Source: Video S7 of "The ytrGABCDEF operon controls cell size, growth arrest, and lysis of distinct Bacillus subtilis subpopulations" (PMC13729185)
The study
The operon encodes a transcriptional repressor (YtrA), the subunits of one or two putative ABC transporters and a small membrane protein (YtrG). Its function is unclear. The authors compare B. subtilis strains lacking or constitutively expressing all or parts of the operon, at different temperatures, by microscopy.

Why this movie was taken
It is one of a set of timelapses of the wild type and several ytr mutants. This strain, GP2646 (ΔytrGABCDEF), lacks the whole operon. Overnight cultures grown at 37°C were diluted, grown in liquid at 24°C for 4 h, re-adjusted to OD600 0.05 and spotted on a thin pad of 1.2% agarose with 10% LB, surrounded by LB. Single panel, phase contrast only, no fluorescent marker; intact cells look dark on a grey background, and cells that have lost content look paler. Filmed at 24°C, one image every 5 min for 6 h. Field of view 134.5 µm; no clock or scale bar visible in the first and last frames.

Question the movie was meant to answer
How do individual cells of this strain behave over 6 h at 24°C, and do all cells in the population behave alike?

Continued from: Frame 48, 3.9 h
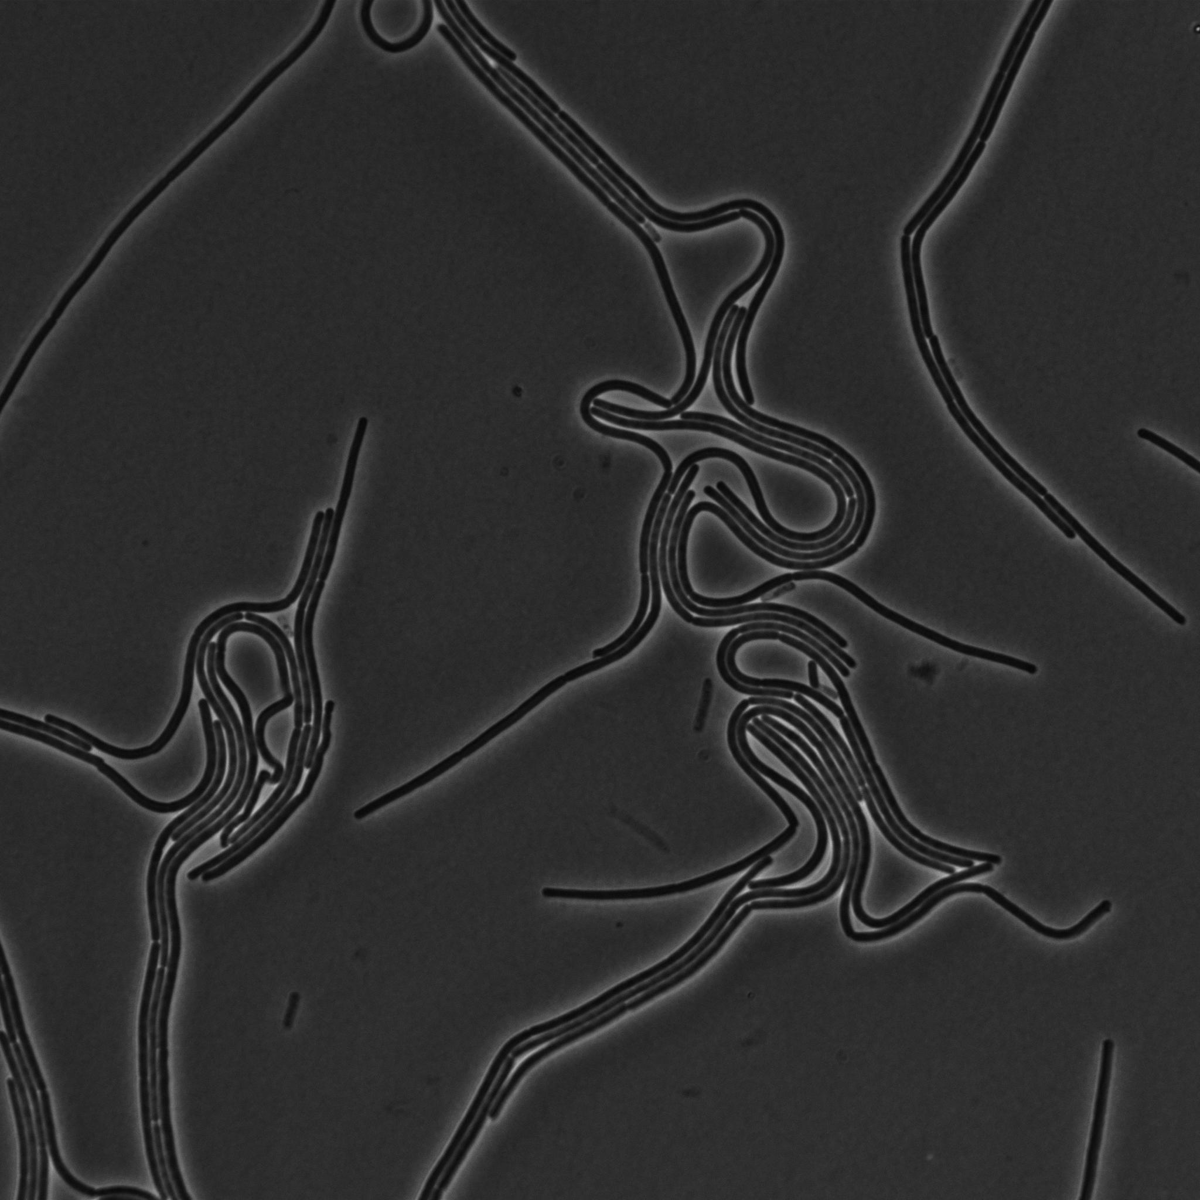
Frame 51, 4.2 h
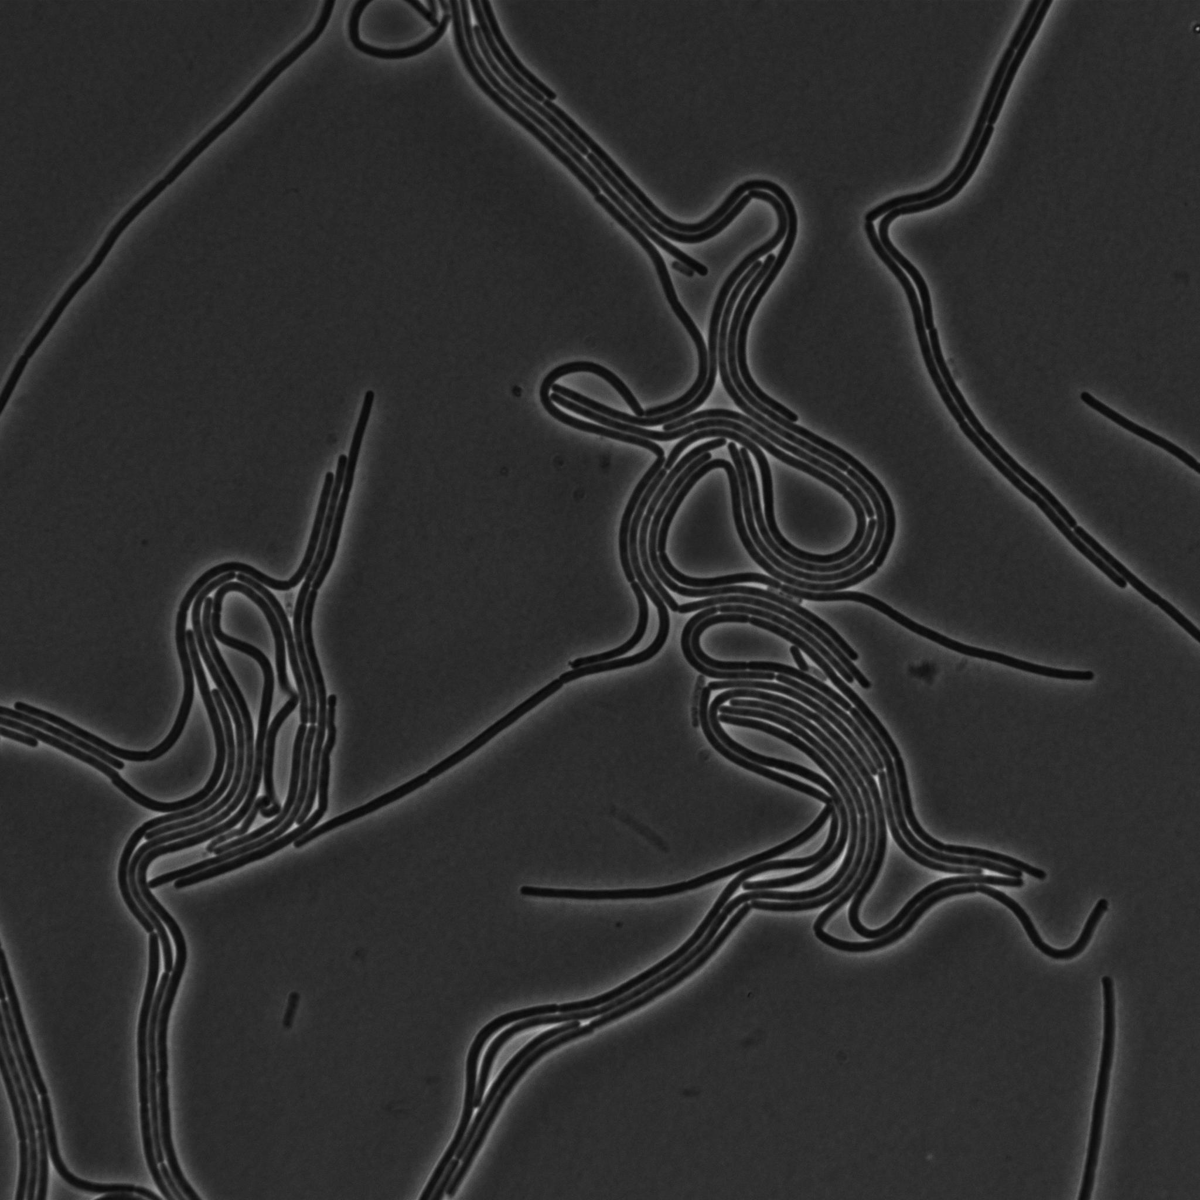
A cell of a growing lineage now lyses. In the left cluster, the thinned and kinked strand is still dark at 4.1 h, but by 4.2 h its lower part has lost more than half of its contrast, so cytoplasm escaped within about 5 min. Its kinked upper part stays dark and begins to curl on itself. Tight folding between stiff neighbours probably broke an envelope that was already weakened.

The isolated grey rod also fails further: when the lower bundle swells against its side at about 4.1 h, it turns patchy and pale along its upper half. A second stalled cell has thus lost content as growing neighbours pressed on it.

The other growers keep elongating and buckle even with open agarose around them, as drag holds their ends. The right-hand pair folds into a Z while its lower end still advances, and the stem below the left cluster bows out. Along the lower diagonal chain the parallel strands bend apart, so side-by-side attachment is probably weak. The long chain from the central bundle reaches the left cluster at about 4.1 to 4.2 h and runs along its edge, so separate lineages now press on each other.

A small ghost is squeezed between central strands. The isolated short rod remains stalled.

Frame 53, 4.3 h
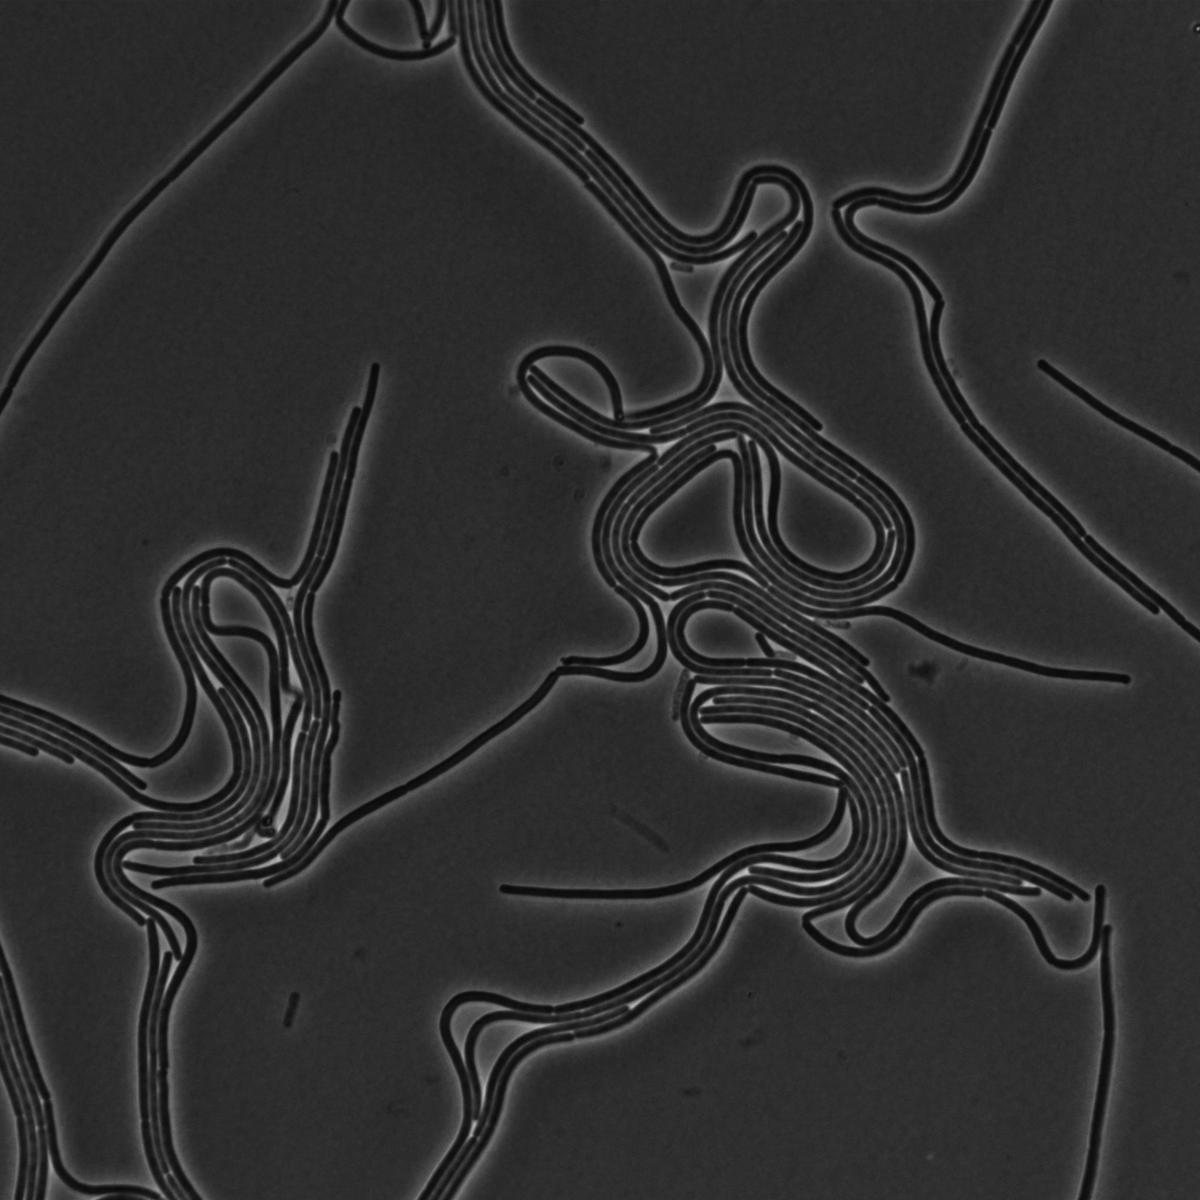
The lysed strand in the left cluster collapses: its emptied tail fades to a faint envelope between the strands by 4.3 h, while the dark upper part, no longer held straight, coils into a ring about 1 µm across. Loss of turgor would let a thinned cell wind up this tightly.

The intact growers keep lengthening without paling, and growth mostly brings chains together or bends them further. The lone lower-right chain advances about 6 µm until its tip lies beside the hooked chain's. The free tip of the upper diagonal chain meets the neck of the neighbouring hairpin and is turned up along it, again suggesting purely mechanical alignment.

Within the central bundle, strands close around the trapped ghost, which then appears outside them, below the right-going chain. It was probably squeezed out as an emptied envelope that no longer pushes back.

Where strands cannot slide, they keep buckling: the right-hand Z tightens and gains a second kink at a joint below, the lower diagonal fold widens, and the stem under the left cluster hinges sharply, with offset poles suggesting a partly or fully broken septal link.

The short dark cell by the central bundle is displaced but stays dark; the patchy grey rod is pushed aside, and the isolated short rod remains stalled.

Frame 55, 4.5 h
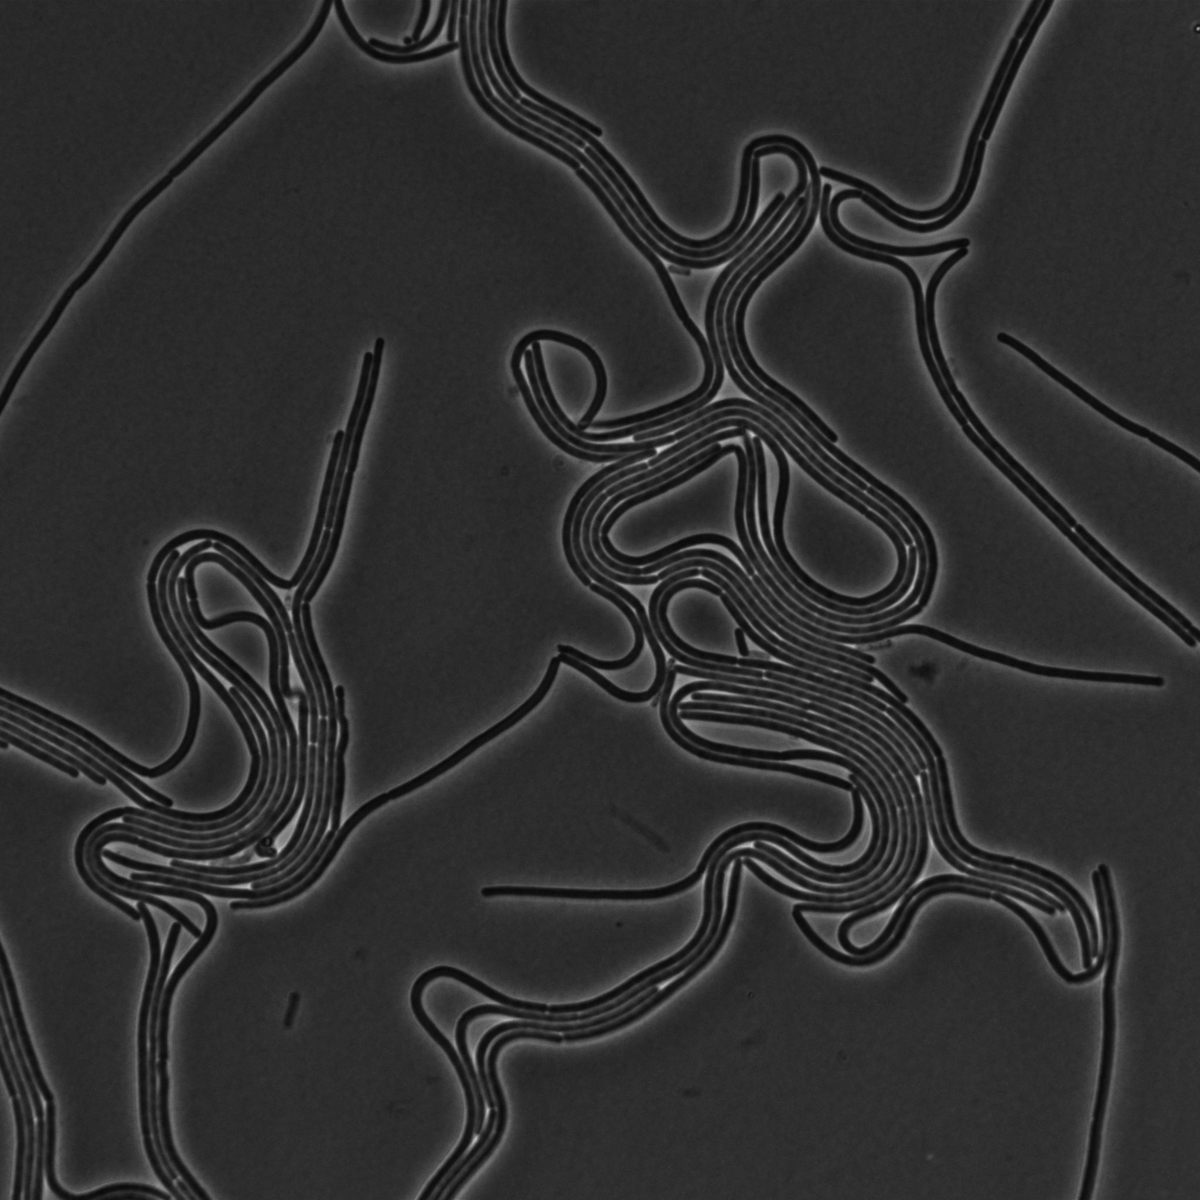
The growers keep elongating, and their ends are now close enough that new length is increasingly turned by neighbours. In the upper right chain, the upper bend reaches the tall hairpin by about 4.4 h. By 4.5 h its two poles sit apart there, so that septal link has probably been cut or torn under compression. The joint below folds over the same 10 min from a shallow kink to an acute spike, its flanking cells swinging nearly side by side while their poles stay together. A partly cut septum acting as a hinge would explain this.

At the lower right, strand tips growing beside the hooked chain meet it and are deflected down into its bend, again steering by contact.

The central bundle pushes outward against the diagonal chain's loop and pins the grey rod between them. That rod still does not elongate. The short dark cell in the loop above is swung upright but stays dense, and the isolated short rod remains stalled. The lysed cell of the left cluster is carried along as a small dark ring with an almost invisible tail; no further growing cell visibly lyses.

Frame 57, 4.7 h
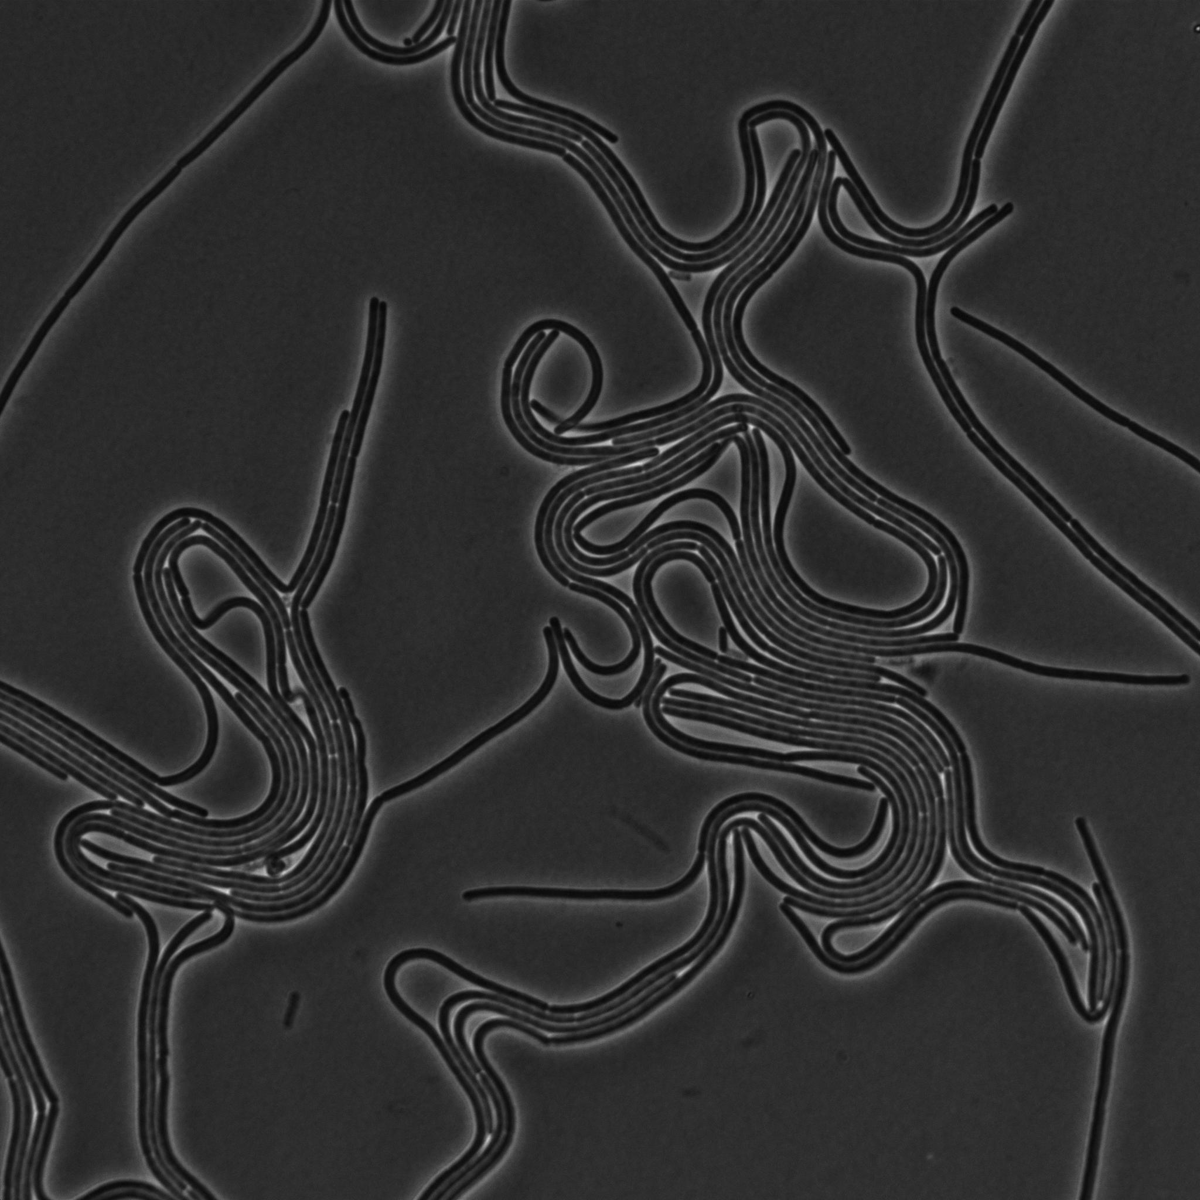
The growers still elongate without paling, and the main change is that several sharply bent joints come apart within about 10 minutes. At the diagonal chain's spike, the flanking cells first fold together, and by 4.7 h their poles show as separate ends lying side by side. The upper right spike also opens into two offset poles, which slide out along the neighbouring bend. The outermost strand of the central bundle's large loop turns from a smooth curve to a corner with two free ends, and the acute joint in the lower hairpin and the joint closing the small curl part too. Compression probably tears septal wall already thinned by hydrolases, although cutting could simply have finished there. No cell darkness is lost at these breaks, so the new poles look sealed.

Free ends still advance quickly: the right-hand tip gains about 6 µm, nearing the vertical chain. The trapped dark cell is only shifted, and the isolated short rod remains stalled.

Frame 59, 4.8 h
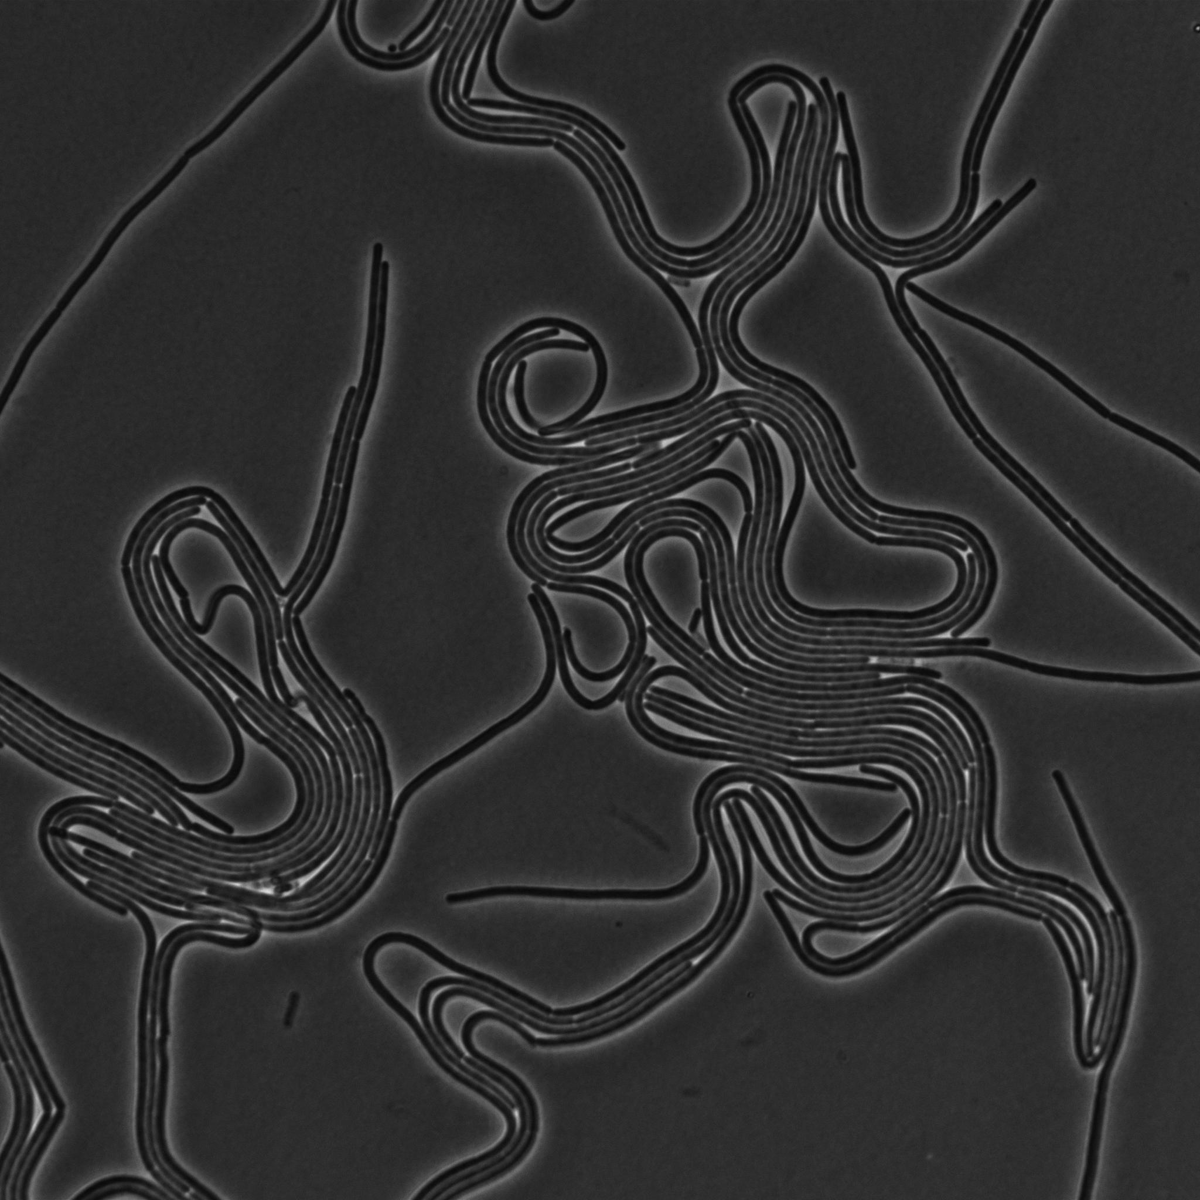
The growers keep elongating, and in the left cluster cells now leave the single layer. As the neck beneath the cluster folds flat at about 4.75 h, its bend lies across neighbouring strands, and dark overlapping segments persist there at 4.8 h. In other work, *Escherichia coli* microcolonies under agarose escape the plane when friction and neighbours squeeze them hard enough (PMC4208374); the same is probably true here.

Elsewhere, opened joints act as sliding ends that relieve compression. At the former spike of the diagonal chain, one freed end climbs until it touches the central bundle while its partner curls inside the bend. At the upper right, the separated poles slide several micrometres up the tall hairpin, and the inner bend beside them opens within about 5 min. The corner of the large loop releases an end that runs out along the right-going chain and encloses the pale ghost again, showing how passively emptied envelopes are moved.

The loop's upper side dents inward as its outer bend bulges, and the advancing right-hand chain reaches the vertical chain, whose neck shifts away.

The coiled remnant of the lysed cell crumbles into small dark granules. The trapped short cell pivots but stays dark, the isolated short rod remains stalled, and no further growing cell visibly lyses.

